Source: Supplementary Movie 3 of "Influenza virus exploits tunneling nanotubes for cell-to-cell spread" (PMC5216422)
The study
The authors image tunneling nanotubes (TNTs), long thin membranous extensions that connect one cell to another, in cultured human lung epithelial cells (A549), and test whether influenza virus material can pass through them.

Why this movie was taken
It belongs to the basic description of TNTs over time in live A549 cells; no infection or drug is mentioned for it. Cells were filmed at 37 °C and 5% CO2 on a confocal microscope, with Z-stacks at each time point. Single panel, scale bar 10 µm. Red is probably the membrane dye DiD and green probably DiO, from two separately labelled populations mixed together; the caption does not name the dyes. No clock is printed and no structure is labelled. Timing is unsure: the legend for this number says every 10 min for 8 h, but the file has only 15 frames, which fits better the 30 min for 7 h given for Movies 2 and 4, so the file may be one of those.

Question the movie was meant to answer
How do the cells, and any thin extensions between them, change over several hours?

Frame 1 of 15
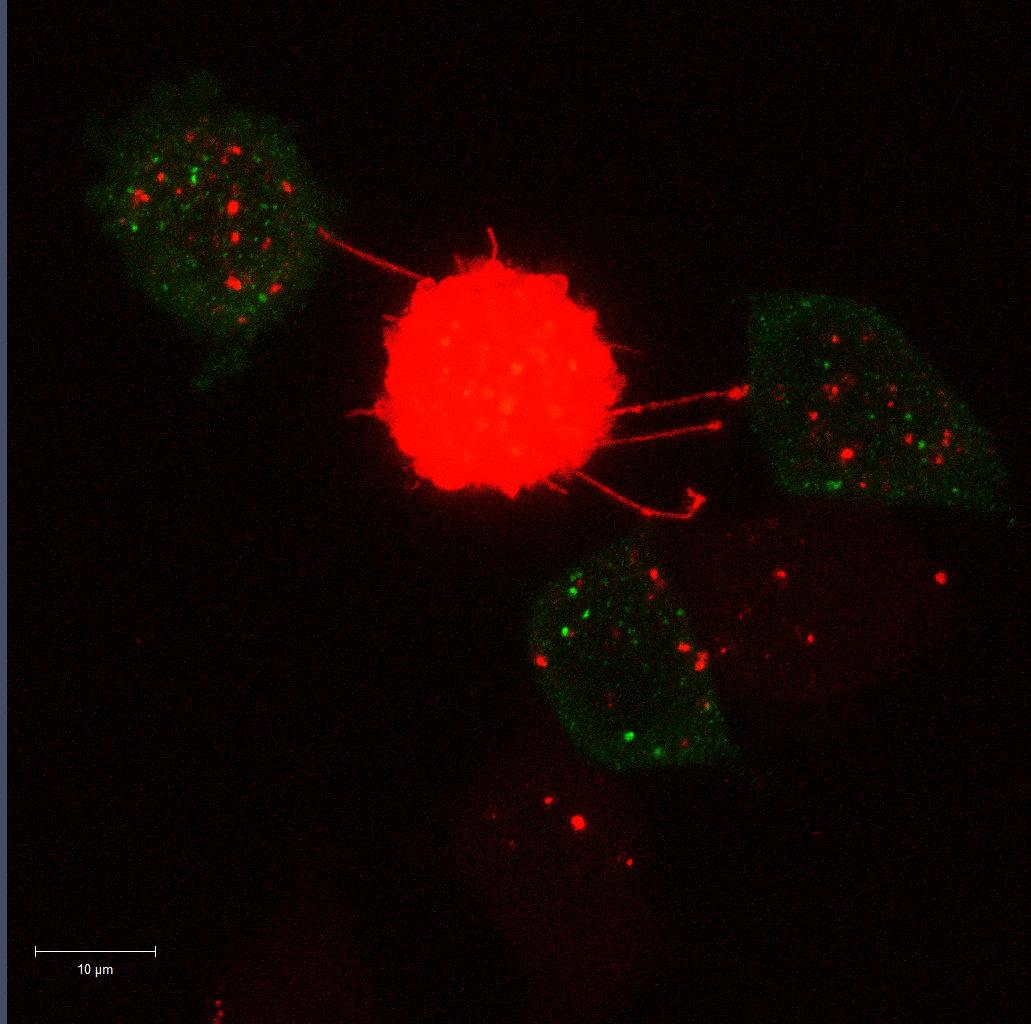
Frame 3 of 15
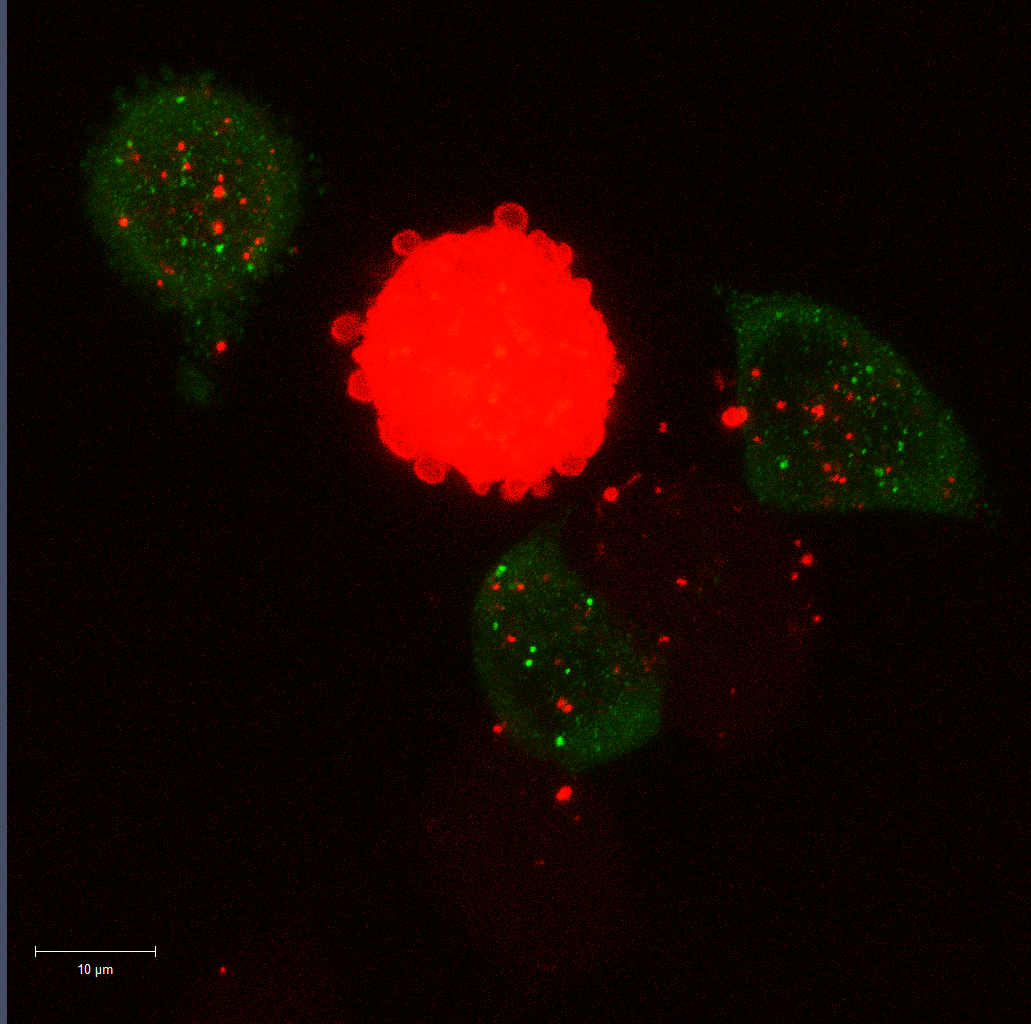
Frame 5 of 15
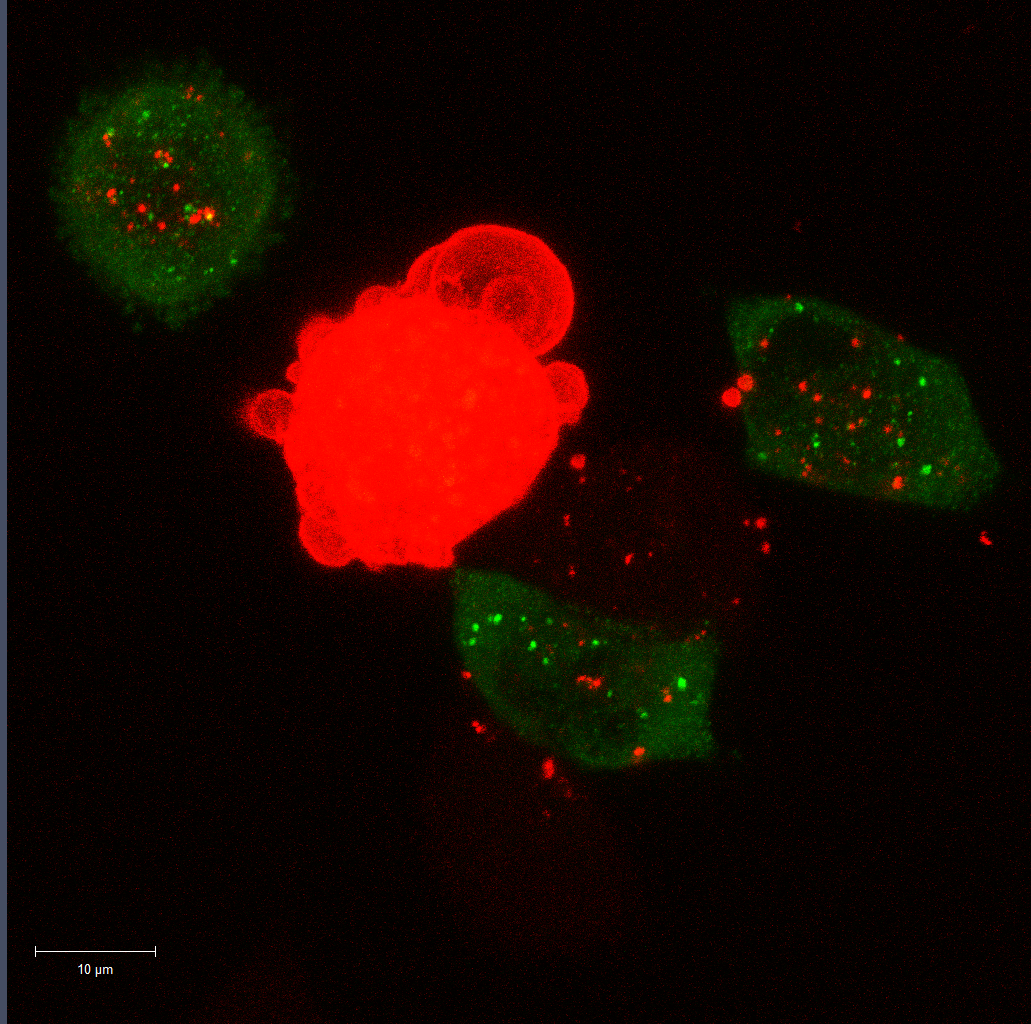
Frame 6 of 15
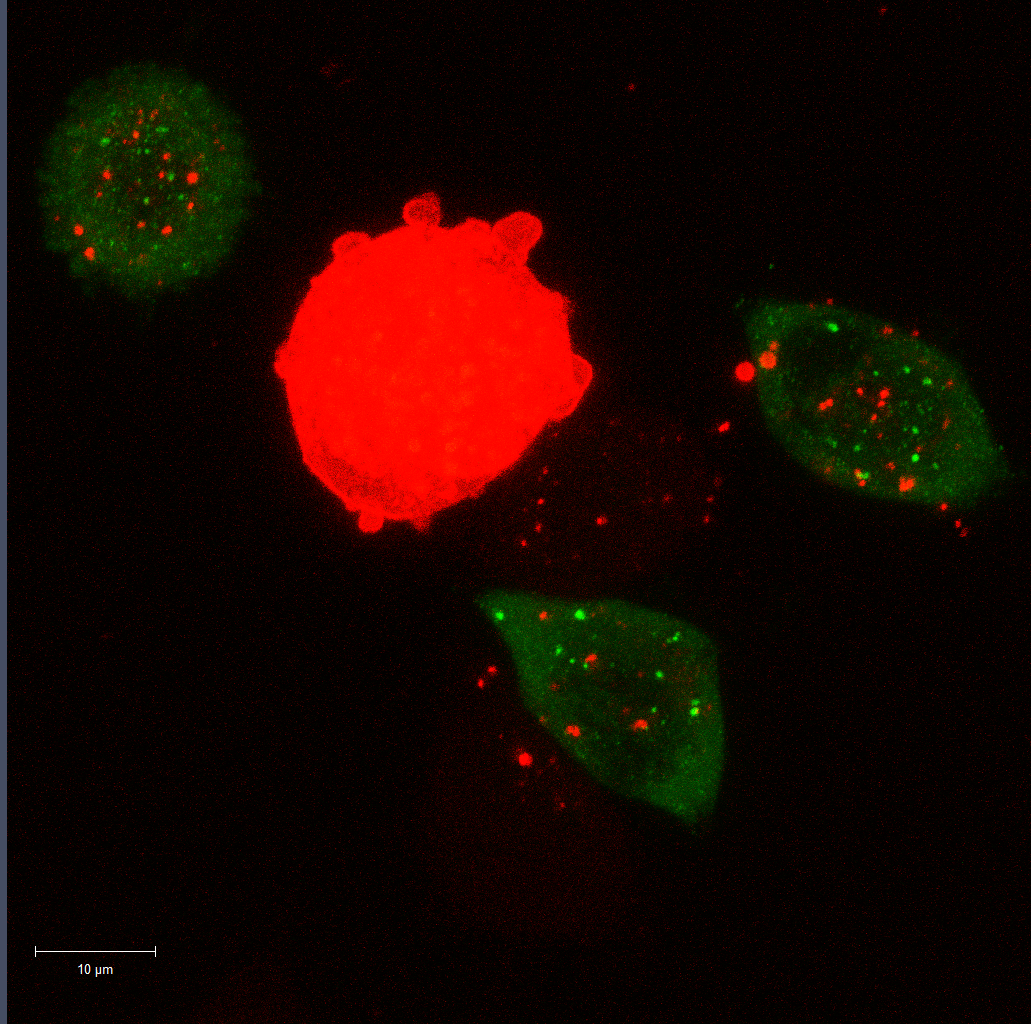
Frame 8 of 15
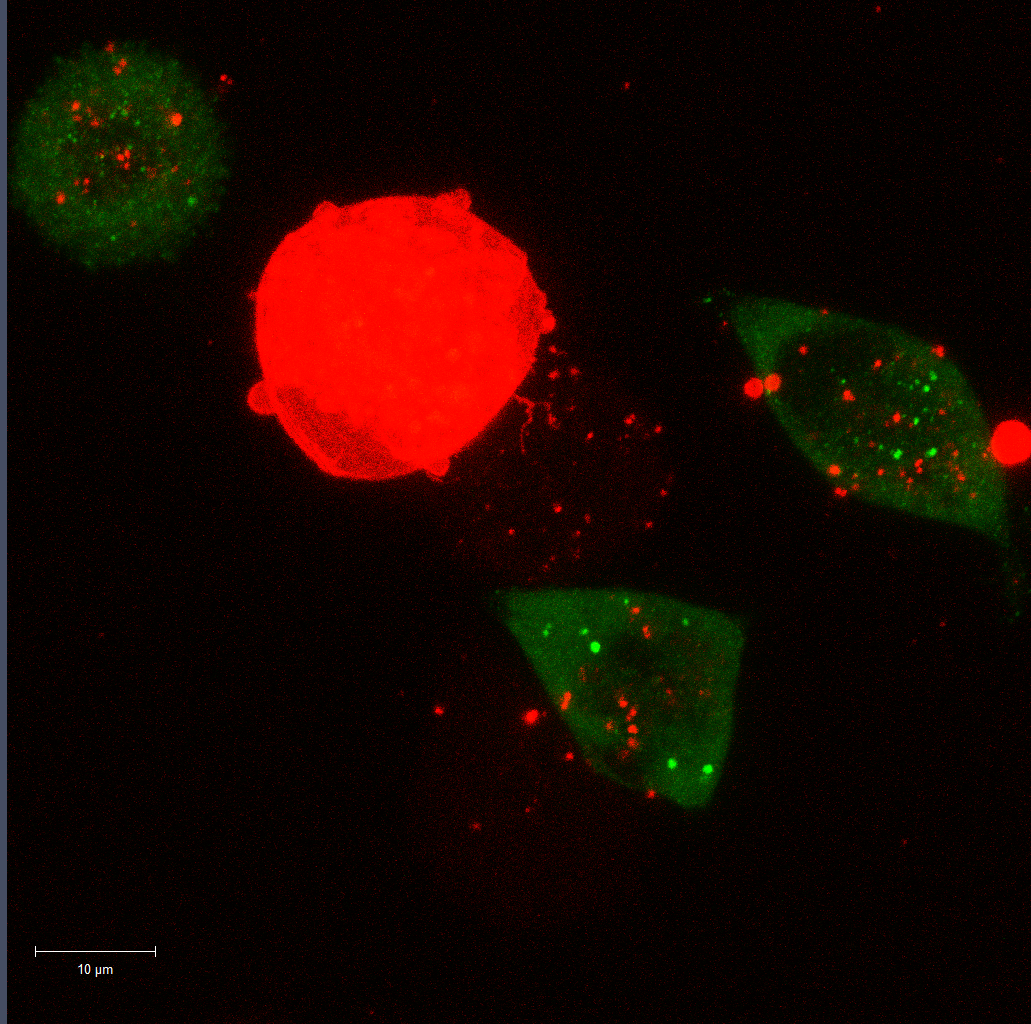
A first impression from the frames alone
The later bridge ends at a membrane body left by an earlier process. Two roughly parallel processes face this DiO cell in frame 1. In frame 2 they are stubs, and two DiD bodies sit at the DiO edge, about one per lost process. The pair stays with that cell, and the thread in frames 9-10 ends at one of them. A random new contact could hit any part of the edge, so ending there suggests either that an undetected tether survived or that the old adhesive spot captured a new process. If so, broken tips could be docking sites that favour reconnection.

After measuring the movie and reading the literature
One later thread lines up with a remnant
Two thin processes from a red cell probably broke and left two blobs on a green cell; hours later one new thread met a blob in one image but stopped just short of it in the next, too little evidence to say that blobs act as docking sites.

The claim needs two tests that this file cannot give: depth data showing that thread and body touch, and many landings to compare with chance. There is one cell pair, one later thread and two frames, so the docking idea is not supported, though not excluded.

A bright DiD-labelled A549 cell first extends two bulb-tipped processes towards a DiO cell. One bulb touches the DiO edge; the other stops about 2.5 µm short in red. In the next frame stubs remain and two new round bodies sit at that edge. I infer, at about 0.7, that the processes broke and left their ends. Total dye before and after agrees within 5%, but the upper process loses 17-19% and the lower gains 14-17%, and the bodies are partly saturated, so this is only compatible. A third process, to the upper-left DiO cell, also vanished by frame 2 and left no such edge body. The count is thus 2 of 3, both on one cell. Movie 4 and Fig. 1e show another break leaving a bulb, and tip excision on a recipient cell is already described.

In frame 9 a new thread runs, in projection, into the upper body, 2 px from its centre. In frame 10 its red signal falls to background about 1.2 µm before the body's rim, although its line still points within the body (5.7 px from centre). The line has moved 16-22 px up, while the body moved 9 px up and 23 px inward. In frame 9 the line also crosses an unrelated red body at its other end, and leaves it by frame 10. About 14% of the facing edge lies within 12 px of a body in frame 9. Projection overlap or chance contact fits best, at about 0.65; docking gets about 0.15.

No surviving tether was found in frames 2-8 by a straight scan that recovered added faint threads in 5 of 5 frames. A curved-path search agreed in frames 2 and 4-8, with less certainty in frames 7-8 because of puncta. Tethers that are dimmer or outside the stack remain possible.

Movie 2 is this same recording in red, so it adds no repeat, but its legend fixes the interval at 30 min. In Movie 4 no new thread forms after the break, so it does not test docking. Supplementary Fig. 5b already prints the early processes, the bodies and the 4.5 h thread; the passages read do not discuss bodies or landing sites. What remains new is a single, unproven contact.

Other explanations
A. Tether survived frames 2-8: about 0.07. Against: straight scan from each body gives lower-quartile contrast at most 1.4 in frames 2-8, against 43.2 and 10.7 in frames 9 and 10; threads added at amplitude 10 were recovered in 5 of 5 frames. Curved least-cost path (frames 2, 4-8): 10th percentile 1.0-2.4 against 24.3 and 42.0. For/limits: path medians rise to 8.9 and 11.7 in frames 7-8, where the path can run over puncta; the curved search had only frames 9-10 as positive controls, and frame 3 was not searched this way. Out-of-stack or dimmer tethers remain possible.
B. The old body captured a new process (docking): about 0.15. For: frame 9 contact, and line aimed at the body in both frames. Against: frame 10 gap of about 1.2 µm, one event, chance proximity.
C. Genuine attachment arising by chance in frame 9, then slipping: cannot be separated from the best explanation without depth; counted there.
D. Bodies are blebs or debris rather than tips: about 0.25. For: the DiD cell blebs, larger red spheres land on other cells in frames 8-12, third process left no body, dye mismatch per process. Against: two new bodies at the two sites, few others that size in frame 2.

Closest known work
Nearest, opened: PMC11257967, a review stating that a protrusion tip can bind the recipient cell and then be excised there. Same: tip material left on a partner cell. Differs: nothing in the passages read on a later thread meeting it. Left as new here: one unproven contact in one frame.
PMC10585809 (opened): 0.5-1.5 µm vesicles from macrophage filopodial tips; similar size, other cell type.
PMC9551289 (opened): TNTs tend to break when cells separate faster than about 0.5 µm/min; fragility, not landing sites.
PMC13237313 (opened): review of TNT tethering and docking, including N-cadherin at tips; no remnant docking in passages read.
PMC9806176 (opened): TNT mechanics.
PMC11473597 (not opened; abstract): migrasomes at retraction-fibre tips.
Searches on reconnection and reuse of sites returned no title or opening proposing remnants as docking sites; not proof of absence.

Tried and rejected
Surviving tether: not found by straight scan or curved path, within the limits given. Movie 2 as replicate: same recording. Frame 15 process as a second landing: free-ended, its line passes 90 px from the nearest body and meets no DiO edge in the image; not a landing. Dye budget as proof of origin: dropped, because the two processes err in opposite directions. Frame 10 gap as DiO masking: unlikely, since red bodies and puncta stay visible over green.

